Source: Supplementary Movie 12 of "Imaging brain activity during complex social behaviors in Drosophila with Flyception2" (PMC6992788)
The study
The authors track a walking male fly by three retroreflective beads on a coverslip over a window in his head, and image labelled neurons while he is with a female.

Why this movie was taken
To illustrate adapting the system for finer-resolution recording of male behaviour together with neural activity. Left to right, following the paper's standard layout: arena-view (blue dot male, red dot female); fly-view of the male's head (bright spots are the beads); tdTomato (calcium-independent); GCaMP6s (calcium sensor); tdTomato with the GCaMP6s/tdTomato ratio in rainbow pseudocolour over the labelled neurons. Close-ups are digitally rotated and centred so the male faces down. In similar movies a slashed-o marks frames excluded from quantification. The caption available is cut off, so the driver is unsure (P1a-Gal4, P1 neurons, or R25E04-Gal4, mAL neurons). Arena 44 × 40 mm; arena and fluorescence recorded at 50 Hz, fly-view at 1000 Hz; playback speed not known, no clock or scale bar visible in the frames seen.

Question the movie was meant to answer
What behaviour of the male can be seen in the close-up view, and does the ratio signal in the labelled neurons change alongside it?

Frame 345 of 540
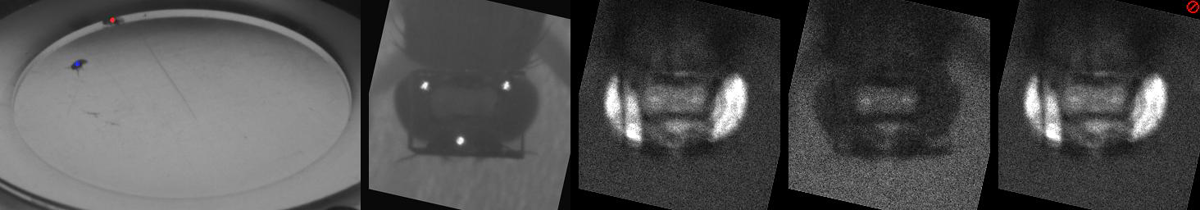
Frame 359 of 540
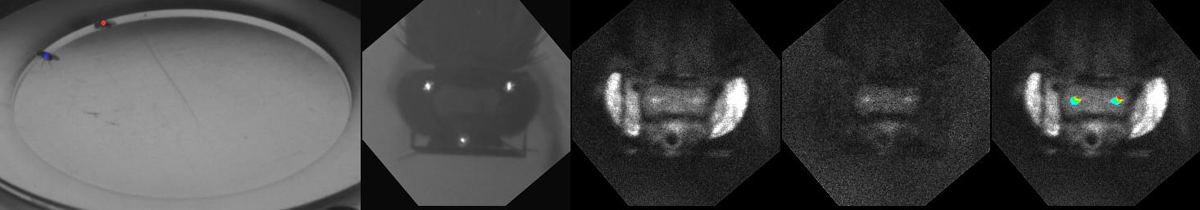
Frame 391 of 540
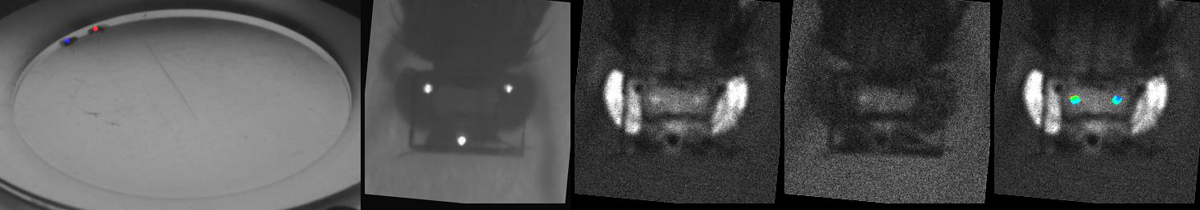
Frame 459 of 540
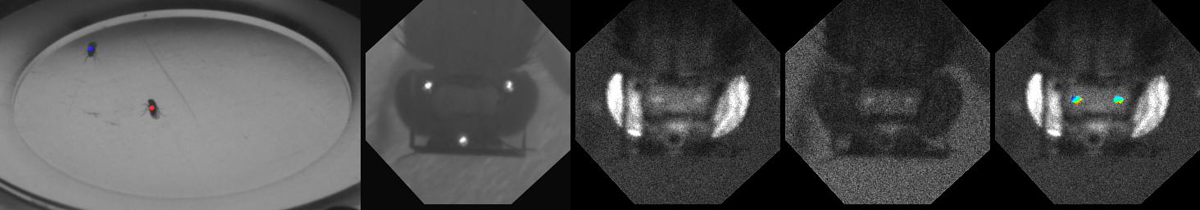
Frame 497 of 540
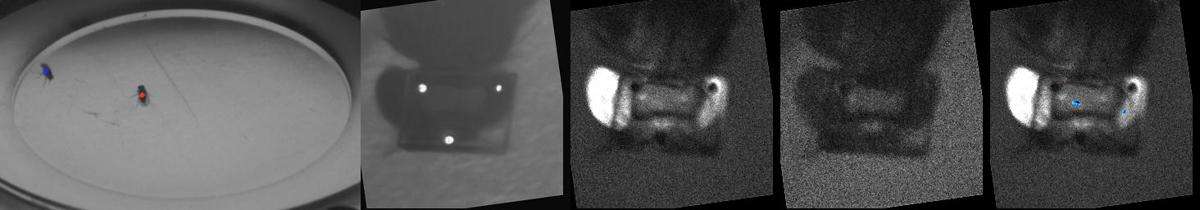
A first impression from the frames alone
Third close meeting gives almost no response, although the male approached and the female's body lay directly ahead of his head. Seen: at about frame 416 the female's autofluorescent body is at the front of the male's head, yet the patches stay mostly low to intermediate (400, 416, 431). The notes put the ratio at about 1.4 to 1.5 times the start. At the first two meetings it reached about twice the start. Nearly all frames here are usable, and no wing extension is visible. Inference: an all-or-none link between neuronal recruitment and display, adaptation to the same female, no effective tap, or active gating (for example, if these are P1 neurons, inhibition by mAL) could each explain the failure. Closeness alone is therefore not enough.

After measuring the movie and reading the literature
Courtship neurons barely respond at a third meeting
In one male fly, courtship-promoting neurons brightened clearly at two of three close meetings with a female, when he also extended a wing, and changed little or not at all at the third, when no wing extension could be seen; why they did not is untested.

First, what could not be tested. Foreleg contacts cannot be counted at 50 Hz with legs out of focus, inhibitory neurons were not recorded, and there is one male with one negative meeting. The cause is open.

P1 neurons promote male courtship and are excited by contact with females. The caption shows this is a P1a recording at half speed, 10.8 s of real time. In 2 of 3 close meetings the GCaMP/tdTomato ratio stepped clearly: +0.315, then +0.142. At the third it stepped +0.013, with an interval including zero; 0 of 55 usable frames passed 0.78, against about half at the others. The first reader's observation therefore holds, as 'little response' rather than 'none': decoded colour rose +0.04, and green contrast on the right side grew without matching red.

The controls are mostly reassuring. Ring ratio was stable. But sharpness changed across the third meeting, and the GFP control movie spreads over 0.13, nearly the size of the second step. The first rise is well above that; the second rests also on its peak of 0.88 and its colour change. The ratio was already 1.4 times start before the third meeting, though the second began equally high and still rose.

The setting needs correction. By centroid the third meeting was as close and as long as the first, but the female stayed about 38 degrees off-axis and 49 pixels or more from the front bead, whereas she reached 17 to 20 pixels near the midline earlier. I do not claim this as the cause: at meeting 1 much of the left-side rise preceded frontal contact, and at meeting 2 an off-axis pass came just before the rise.

A wing was extended at 2 of 2 meetings with a step and was not seen at 1 of 1 without, but after about frame 411 a wing could be hidden by the dark wall. A foreleg points forward at 406-410, so a tap is unresolved. In Movie 9, wing and ratio do not match frame by frame.

The likeliest account, at about even odds, is ordinary: P1 rises with active courtship or effective contact rather than distance. Rapid gating is possible but unproven, and the higher second peak argues against simple habituation.

Fig. 2b already plots P1 falling while flies stay under 5 mm apart, and tethered work ties P1 to each conspecific tap. What remains new is one undescribed weak encounter. The raw 1000 Hz video and more males would decide.

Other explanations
Effective tap but P1 gated or habituated (mAL, feedback inhibition, falling arousal): about 25%. For: steps shrink 0.315, 0.142, 0.013; foreleg forward at meeting 3. Against: peak at meeting 2 (0.88) is not lower than at meeting 1 (0.83), as habituation would predict; gating itself untested.

Signal already elevated, so the step is masked by slow indicator decay or a partial ceiling: about 12%. For: 1.39 times start before meeting 3, and a response added to a falling signal could look flat. Against: meeting 2 began at 0.640 and still rose.

Undetected wing extension after frame 411, giving display without a P1 step: about 8%. Neither shown nor excluded.

Measurement problem (focus mismatch, mask, display scaling): about 5%. For: sharpness and red contrast change across meeting 3. Against: ring ratio stays near 0.63 to 0.70; two read-outs agree the change is small.

All-or-none link between P1 and display: not supported; steps are graded, and 2 positive and 1 negative meetings cannot show it.

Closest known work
Nearest: PMC6992788 (source, opened): same driver and assay; Fig. 2b shows P1 falling while flies stay close. Left as new: only one described encounter without a clear step, after two with one, in one male.

PMC11540906 (passages opened): tethered males; P1 robustly activated each time a D. melanogaster male tapped a conspecific female. It makes a missed tap plausible at meeting 3; it also reports non-responding animals with a split driver, in its imaging of another group. Differs: tethered, no failure on repeat in the passages read.

PMC4695383 (passages opened): female-pheromone cells excite P1, mAL inhibits it. Differs: stimulation in preparations.

PMC6721794 (passages opened): proposed NPF feedback suppressing P1 after exposure to many females. Differs: not repeated meetings within seconds.

PMC11604218 (passages opened): P1a activation by gene-expression mapping; no encounter time course.

Searches found no failed-encounter recording, but cover only titles and abstracts of the open subset.

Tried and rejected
Rejected: duplicate frames (none); centroid distance or duration as the difference; hard ceiling (meeting 2 rose from the same level). Made unlikely, not excluded: focus (ratio-sharpness correlation -0.26, but sharpness changes across meeting 3) and bleaching (ring ratio stable). Weakened by my own data: off-axis geometry as the cause, because meeting 1 rose before frontal contact. Not usable: Movie 11 distance (tracker jumps, probable identity errors). Movie 9 wing check on 15 sampled frames was mixed: wing out at ratio 0.60 (frame 481) and 0.82 (541), high ratio with wings apparently folded at 601-661 (0.78, 0.73), so ratio and wing are not matched frame by frame.

